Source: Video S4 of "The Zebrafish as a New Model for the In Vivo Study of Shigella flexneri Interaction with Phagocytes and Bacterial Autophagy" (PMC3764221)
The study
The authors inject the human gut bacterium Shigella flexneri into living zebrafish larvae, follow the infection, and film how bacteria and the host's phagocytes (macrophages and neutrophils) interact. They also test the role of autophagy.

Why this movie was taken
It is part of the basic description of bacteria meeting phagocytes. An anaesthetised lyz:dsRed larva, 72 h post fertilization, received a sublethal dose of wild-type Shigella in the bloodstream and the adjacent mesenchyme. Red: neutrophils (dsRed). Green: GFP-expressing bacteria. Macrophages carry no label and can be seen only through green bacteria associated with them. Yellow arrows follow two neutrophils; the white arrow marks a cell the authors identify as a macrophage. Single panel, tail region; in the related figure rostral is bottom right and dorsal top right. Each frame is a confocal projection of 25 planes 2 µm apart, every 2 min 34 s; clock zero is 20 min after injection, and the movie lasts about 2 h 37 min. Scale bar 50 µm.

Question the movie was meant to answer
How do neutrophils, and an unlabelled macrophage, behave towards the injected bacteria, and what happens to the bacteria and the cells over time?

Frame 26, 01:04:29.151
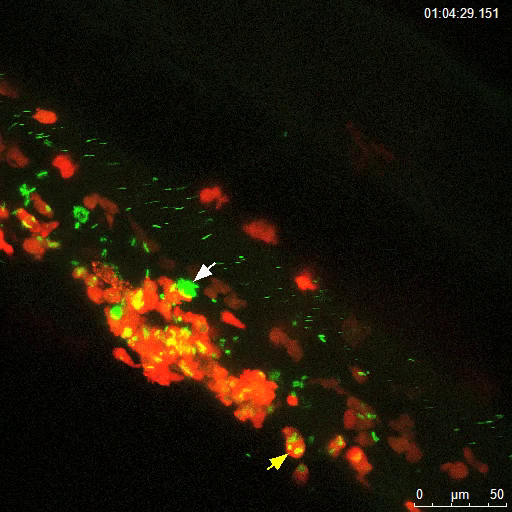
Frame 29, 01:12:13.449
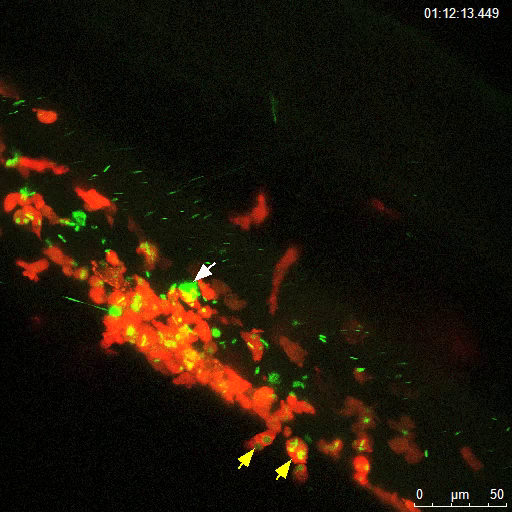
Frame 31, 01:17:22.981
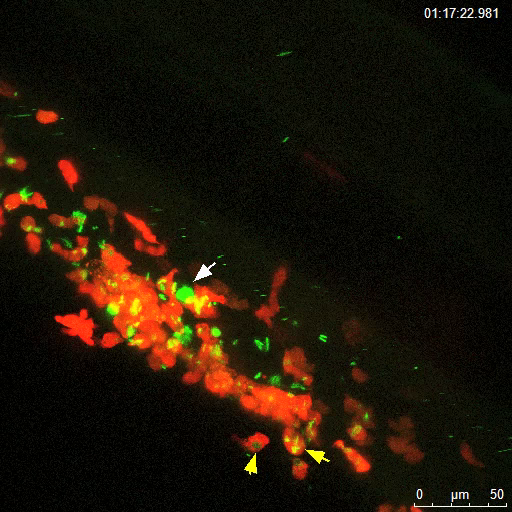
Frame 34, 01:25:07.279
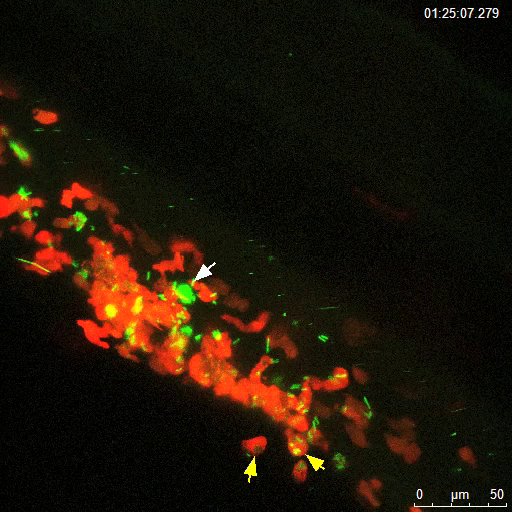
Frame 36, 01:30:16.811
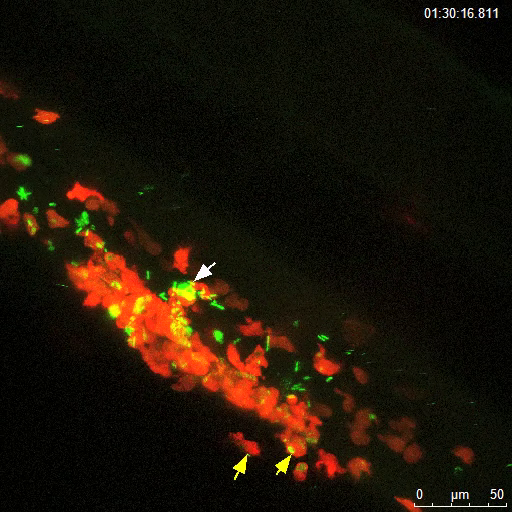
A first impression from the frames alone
A dorsal neutrophil appears to shuttle back and forth along one track and never joins the infection. Seen: from about frame 25 a single dim dsRed cell occupies a line roughly parallel to the body axis. It is near the rostral end at frames 35-41, the caudal end at 44, rostral again at 50, caudal at 53-54, rostral at 58 and caudal at 61-62. The excursions are roughly 80 µm, the turning points nearly coincide, and the last cycles take about 20 min. The frame 50 to 53 leg implies about 10 µm/min (eye estimate). The notes describe dorsal neutrophils only as migrating. Inference: the cell may be confined to a structural path (myoseptum, nerve, lymphatic or poorly perfused vessel), or it may patrol and reverse at each end because it gets no clear directional cue although bacteria and a swarm lie within 100 µm. Several cells taking turns on the same track is the main alternative.

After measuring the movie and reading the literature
One neutrophil shuttles along one straight line
In one infected fish larva, one immune cell moved back and forth for 85 minutes along a straight line about as long as one body segment and did not join the crowd of its fellows at the bacteria less than 100 µm away; why it turned back is not known.

One cell in one larva was followed, so nothing here speaks for neutrophils in general. No control or second example exists in the paper's movies that I opened, and the cause of the reversals could not be tested.

The cell itself is real. With the red channel brightened, a dim neutrophil is visible in the dorsal trunk in 34 of 34 frames from 29 to 62, 85 minutes, with no other cell near enough to be confused with it. It keeps to a line parallel to the body axis, with 3.7 µm rms scatter across the line against a range of 107 µm along it, at a median 7.6 µm/min. Tissue drift is 2 pixels or less. It is often thin and aligned in mid-run and compact or branched at the rostral end.

The first reader's account needs narrowing. At frames 22-28 the cell is off the line. An objective detector finds 6 or 8 turns depending on threshold, and 1 or 3 of them lie inside the track. 'Shuttles' is fair; a regular cycle is not. A cell used the same line at frames 15-20, but I cannot say whether it was the same one.

Where is the line? Green bacteria pooled over the movie outline two adjacent intersegmental vessels about 90 µm apart, one segment. The line runs along the dorsal edge of the notochord, at the level where these vessels bend rostrally. I infer a tissue plane at or near the horizontal myoseptum, but depth is lost in the projection, and a nerve, lymphatic or lumen remains possible.

It is tempting to say the cell is turned back at the segment boundaries. The numbers do not establish this. Five of eight turns lie within 15 µm of a vessel, where 43% would be expected (P = 0.23). Sliding the vessels along gives as good a match in 21% of positions, and the cell once overshoots a vessel by 11 µm. Simulated free walks stay this short in 0.3-2% of runs if persistent, but in 6-12% if not. So sideways guidance is well supported, end barriers are not, and failure to sense the swarm is only one reading of failure to go there.

The paper's text, Fig. 3 and Fig. S2 do not describe or mark this cell. The nearest work I opened shows neutrophils channelled by skin cell architecture. What remains new is one example of repeated reversal on a straight deep-trunk line. Tracking many neutrophils with vessel and myoseptum labels, in infected and uninfected larvae, would decide it.

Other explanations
(1) Guided sideways as above, and reflected by the two segment boundaries: included in the best explanation, about 0.35; 5 of 8 turns agree, not above chance. (2) Inside a lumen, or along a nerve or lymphatic precursor: 0.25. The thin aligned shape fits and no label excludes it; against a lumen, the cell rounds and branches up to 8 µm off axis at the rostral end, and no moving bacteria mark the track although both vessels carry them. (3) Self-directed patrol or a changing chemical cue: 0.1, no independent evidence. (4) Random motility without any guiding structure: 0.05, hard to square with 3.7 µm scatter across the line. (5) Several cells taking turns: excluded for frames 29-62, open for frames 15-21. (6) Drift or repeated frames: excluded.

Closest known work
Nearest: PMC12889812 (opened, preprint): larval zebrafish neutrophils are constrained by surrounding skin cells and take the path needing least reorientation. Same: tissue architecture steers neutrophils. Left as new: repeated reversal on one straight deep-trunk line of about one segment; not found in the passages read. PMC12140350 (opened): spontaneous confined migration in larval epidermis; no such track in the passages read. PMC4073276 (opened): leukocytes spread randomly around an infected notochord and cannot enter it; same surface, no individual shuttling in passages read. PMC4661044 (opened): neutrophils tracked to somite injections; no repeated track found. PMC3401556 (opened) and PMC6856356 (abstract only): neutrophils leaving wounds, net departure. PMC6049935 (opened): nothing relevant. PMC3868611 and PMC9225946 (abstracts only): random motility after heat shock; search-then-run turning.

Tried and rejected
Regular oscillator: rejected (autocorrelation 0.12; turns inside the track). Turning points fixed by vessels: not demonstrated (P = 0.23, 0.21 and 0.42); my first draft leaned on this match and I have withdrawn that. Along-axis confinement against a free walk: P = 0.003 to 0.12 depending on persistence. Turnover of cells: rejected for frames 29-62 only. Drift: rejected. Shape dependent on position: eccentricity r = -0.28, not convincing. Bacterial cargo: none distinct. Other movies as replicate or control: unsuitable; S2, S5, S8-S10 not opened.

